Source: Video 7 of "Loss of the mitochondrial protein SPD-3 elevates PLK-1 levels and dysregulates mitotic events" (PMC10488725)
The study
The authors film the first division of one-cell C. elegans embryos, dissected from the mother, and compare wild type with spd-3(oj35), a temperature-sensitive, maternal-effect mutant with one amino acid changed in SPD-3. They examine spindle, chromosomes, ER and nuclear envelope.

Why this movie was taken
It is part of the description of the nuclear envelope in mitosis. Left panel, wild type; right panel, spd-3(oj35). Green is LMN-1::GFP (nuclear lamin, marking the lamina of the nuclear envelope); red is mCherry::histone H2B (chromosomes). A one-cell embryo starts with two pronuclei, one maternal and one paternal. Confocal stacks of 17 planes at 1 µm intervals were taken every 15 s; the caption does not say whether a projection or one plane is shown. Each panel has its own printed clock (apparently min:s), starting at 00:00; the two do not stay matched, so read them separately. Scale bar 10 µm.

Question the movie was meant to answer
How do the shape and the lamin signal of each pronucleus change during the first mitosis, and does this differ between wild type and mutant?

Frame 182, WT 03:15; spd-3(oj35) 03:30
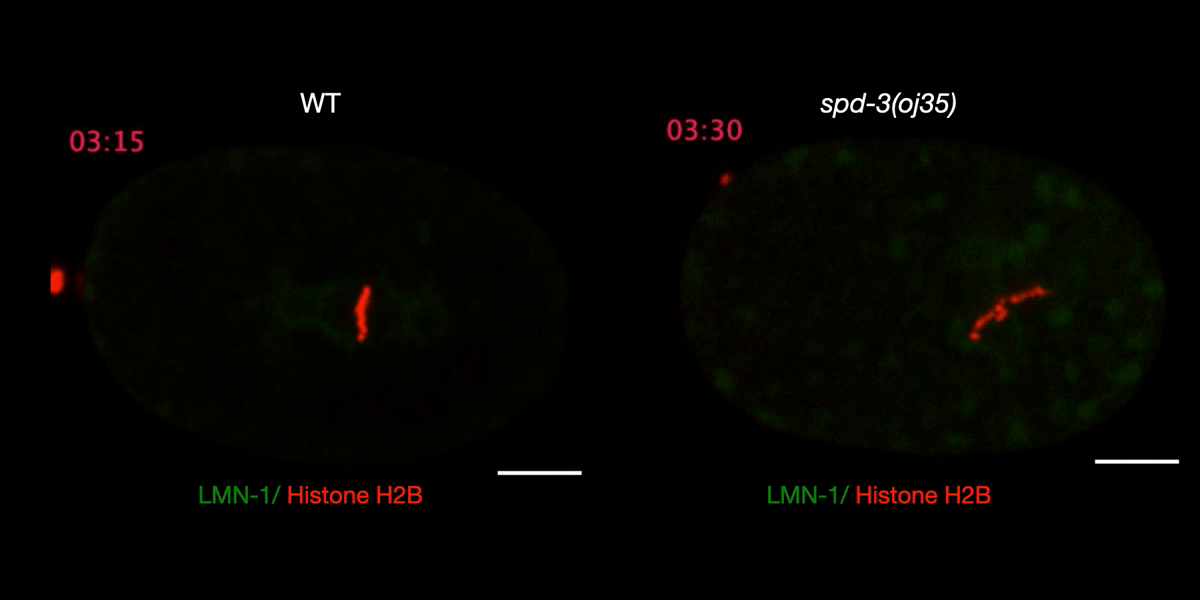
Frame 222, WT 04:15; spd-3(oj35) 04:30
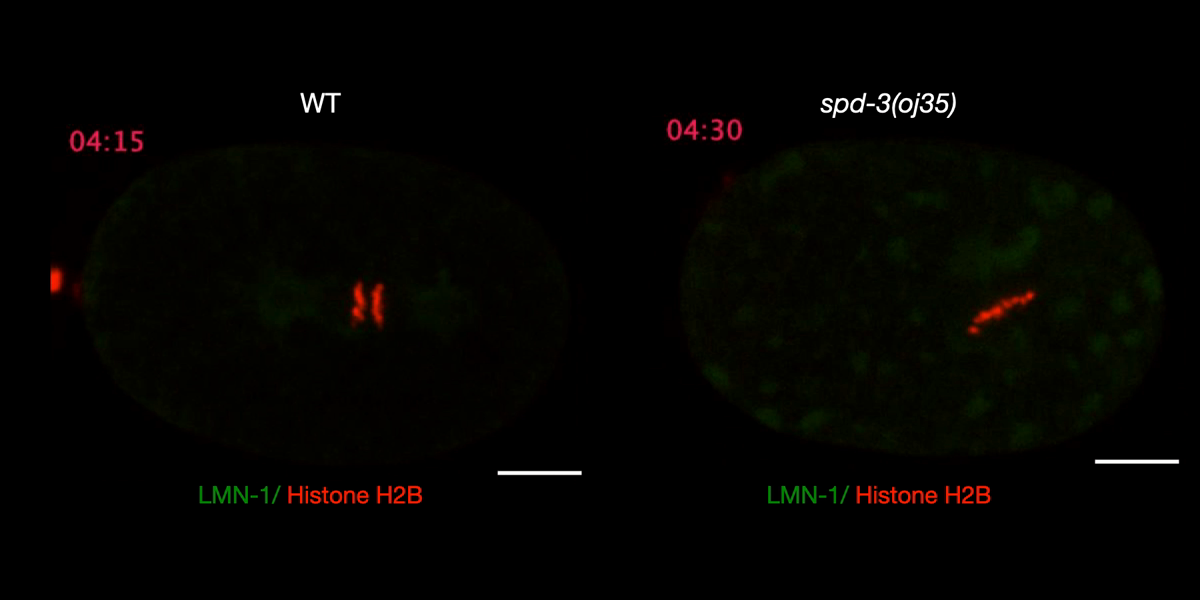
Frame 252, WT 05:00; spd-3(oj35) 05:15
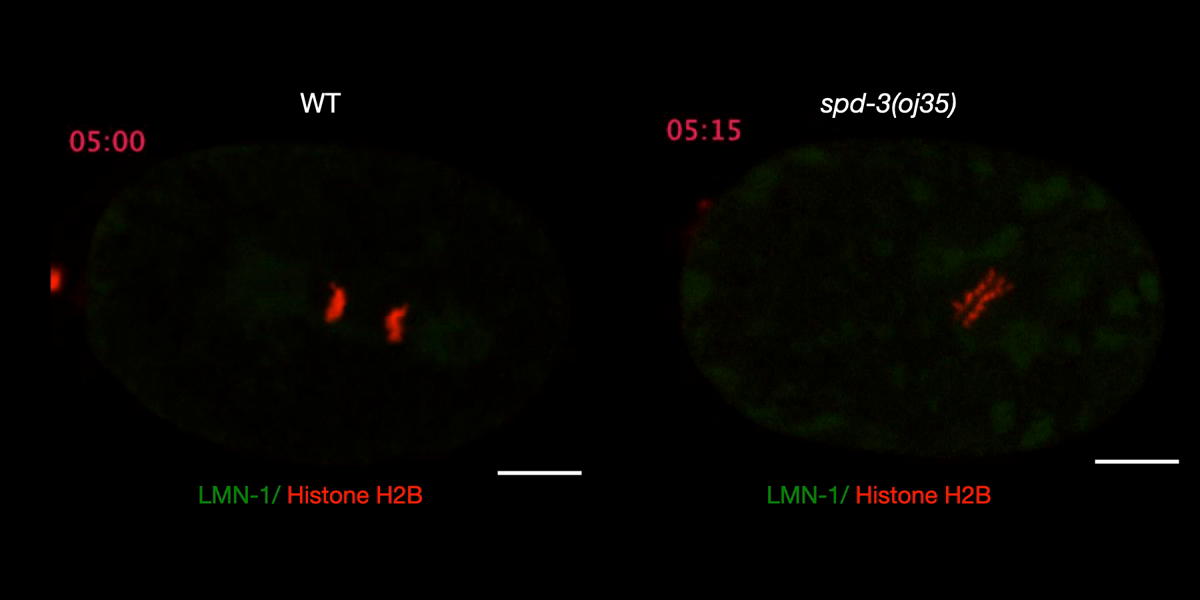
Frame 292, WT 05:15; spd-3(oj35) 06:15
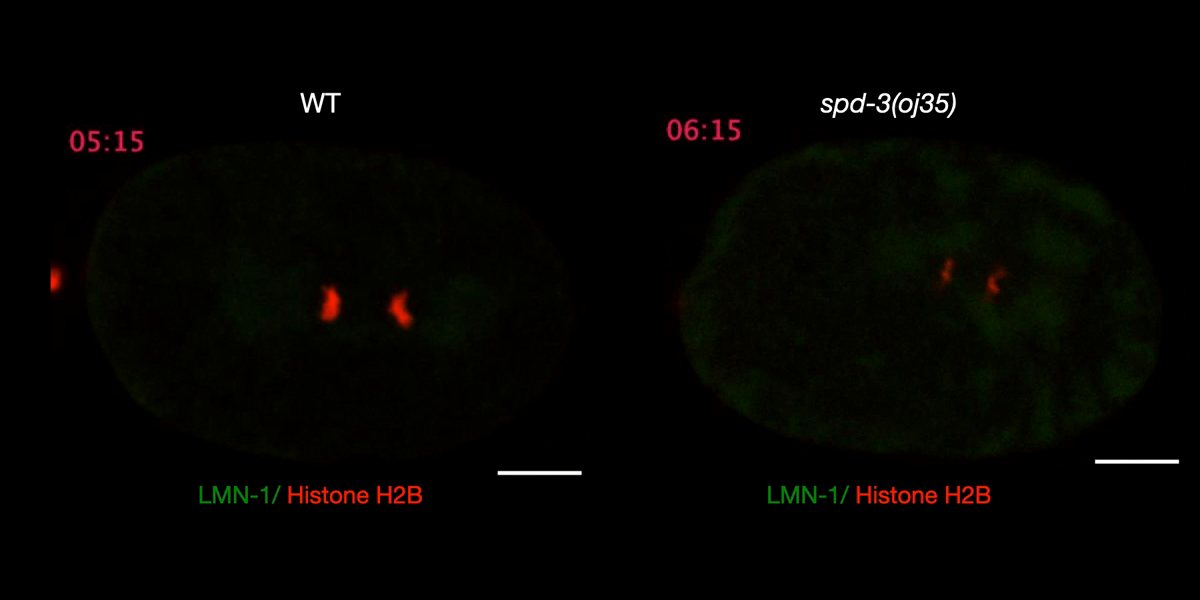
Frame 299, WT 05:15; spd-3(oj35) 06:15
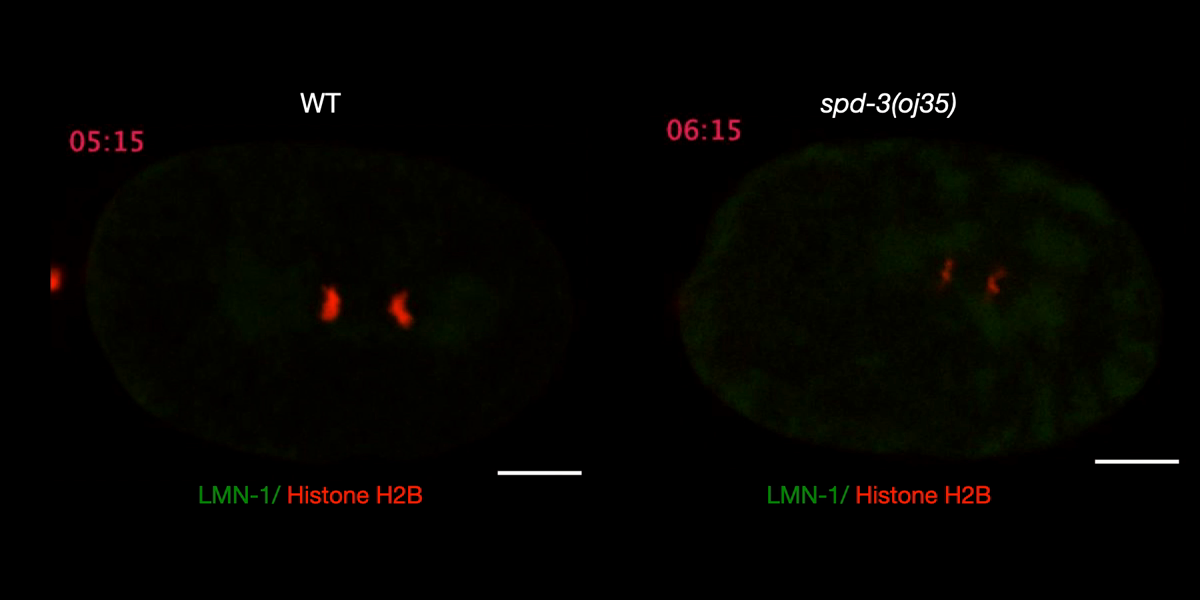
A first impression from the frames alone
The mutant cell may turn as a whole during anaphase, so spindle 'realignment' may not be spindle-specific. The polar body stays near one place on the anterior edge for about 4 min. From about 04:45 to 06:15 it slides along that edge to the anterior tip, by my rough estimate about 14 µm. Over the same 90 s the plate, then the sister sets, turn in the same screen direction, from about 30° to nearly 80° to the long axis. The sets dim and shorten, and the LMN-1 patches are rearranged. Wild-type zygotes are known to rotate within the eggshell around anaphase, mainly about the long axis. A turn of the whole cell, or a roll bringing an oblique spindle into a different projection, could therefore account for much of what note 11 read as cortical forces correcting the spindle. The polar body follows the outline, so a pure roll does not fit exactly, and it may instead slide on its own. The wild-type polar body lies near the axis and would not reveal a roll.

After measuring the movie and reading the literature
The spindle turns, not the whole cell
In one filmed mutant worm embryo the tilted division spindle swings by about 45 degrees while the cell's edge turns only about 7 in the image plane, so a turn of the whole cell does not explain most of the correction, although a polar body and the nearby cell edge do slide at the same time.

The test that would settle this, one 3D rotation fitted to the z-stacks, cannot be run on a single displayed plane. What follows rests on one V7 embryo, with two others as controls.

The first reader suspected that a tilted mutant spindle seems to straighten because the whole cell turns. Several raw events are real. From about 04:30 the polar body slides toward the anterior tip while the spindle turns in the same screen direction, and LMN-1 patches rearrange. The path is shorter than claimed: one followed lobe moves about 8 µm by 05:45, and 14 µm probably joins two lobes of one body. The final "80°" comes from nearly vanished chromosome fragments; the pole axis gives a sounder 45° turn.

If the cell turned rigidly, its landmarks should turn equally. From 04:30 to 06:15 the cortex turned 7°, outer cytoplasm 17° and the pole axis 45°; synthetic turns of 3 and 8° were recovered. By 05:00 the cortex had turned only 0.5°. A gradient falling from spindle to edge is what a spindle stirring its surroundings would give, but force was not measured.

A simple roll about the long axis cannot change pole separation along that axis, yet this grew from 5.8 to 14.3 µm between 05:00 and 05:45 while the transverse part shrank. Elongation plus roll would put the poles far apart in depth, yet both stay visible.

Several results go the other way. The outer cytoplasm turned in the spindle's sense by more than a third as much. Five of six cortex sectors shifted together at 05:15-05:30, and patches then lose correlation. The embryos lay under a coverslip, and loading elicits rotational cortical flow in wild type. So a modest late roll or swirl remains likely.

In V5 and V6 the plate turns 45-50°, mostly before anaphase, while peripheral patches turn about 2 and up to 7°; the polar bodies enter the plane later. A whole-cell turn therefore fails in 0-for-2 controls, 0 of 3 overall. These two turned mainly in metaphase, so they show that the events are separable, not that they are identical. In V2 the polar body also brightens around anaphase onset: late arrival in 3 of 3.

In V7 the polar body moves with neighbouring upper-anterior cortex while the tips stay still until 05:15: local movement, not rigid rotation.

The paper reports misalignment at anaphase onset; I found nothing on this later turn or on polar bodies. Whole-cell rotation that aligns spindles is published for AB cells, with similar behaviour in mouse zygotes. The caution was reasonable, but it explains little of the rotation here.

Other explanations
1. Rigid whole-cell turn in the image plane produces most of the spindle turn: 4%. For: same sense, overlapping time, +1.7-1.8° per step of cortex at 05:00-05:30, most sectors together at 05:15-05:30. Against: 7° versus 45°; the spindle begins first; 0 of 3 embryos.
2. Pure roll about the long axis reprojects an oblique spindle: 6%. For: patches decorrelate, chromosome sets dim and shorten after 05:45, coverslip-loaded embryos are known to show rotational cortical flow. Against: axial pole separation grows about 2.5-fold by 05:45; the polar body shifts several µm along the long axis; both poles stay visible.
3. Spindle-specific turn plus a modest late roll or rotational flow (compatible with the best explanation): about 60% that some occurs after 05:15; untestable in one plane.
4. Two bodies coming into focus in turn as the whole of the polar-body movement: 10%. For: two lobes, intensity swings. Against: the upper lobe is followed stepwise 04:30-05:45. Probably part of the last step.
5. Stage drift: under 2%. Fitted translation is at most about 0.2 µm per step.

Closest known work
Nearest: PMC11194556 (passages read): a constricting cytokinetic ring rotates the entire cell, aligning the spindle with the long axis in compressed C. elegans AB cells, with similar behaviour in mouse zygotes. Same: alignment during anaphase inside a shell. Differs: AB cell, wild type, cell turns; here a mutant zygote, the spindle leads and the cortex barely turns.
PMC6803361 (passages read): compressed one-cell embryos show rotational cortical flow at cytokinesis, scaling with load; cites likely rotation of whole spindle and nuclei (Schonegg 2014; Bolková and Lanctôt 2016, neither opened). Differs: no tilted spindle.
PMC4269833 (passages read): chiral counter-rotating zygote flow, preceding the known whole-cell rotation at division.
PMC13340844 (passages read): zyg-8 mutants, spindle misoriented at the end of anaphase, rescued by lowering cortical pulling; opposite outcome.
PMC10488725 (source, passages read): the misalignment itself.
Left as new: only the size of the cell turn relative to the spindle turn in this mutant, from one embryo.

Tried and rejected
Not possible: 3D rigid fit (no stacks); wild-type comparison (no trackable patches, ends about 60 s after anaphase onset). Whole-section rigid fit: 0.2-2.2° per step, control 6° read as 5.9°; it mixes spindle with surroundings, so replaced by the region-split fit. In a check the spindle windows also fluctuate before 04:30 (-1.5 to +3.7° per step), so the pole axis is the better spindle measure. Cortex kymograph: top and bottom include masked label areas, so only unmasked sectors were used. Sector fits at long intervals gave implausible shifts (such as -27°) from repeated patches; only step-by-step shifts were used. Tip-versus-flank decorrelation as a roll test: mixed, no conclusion. V4: EBP-2 foci only.

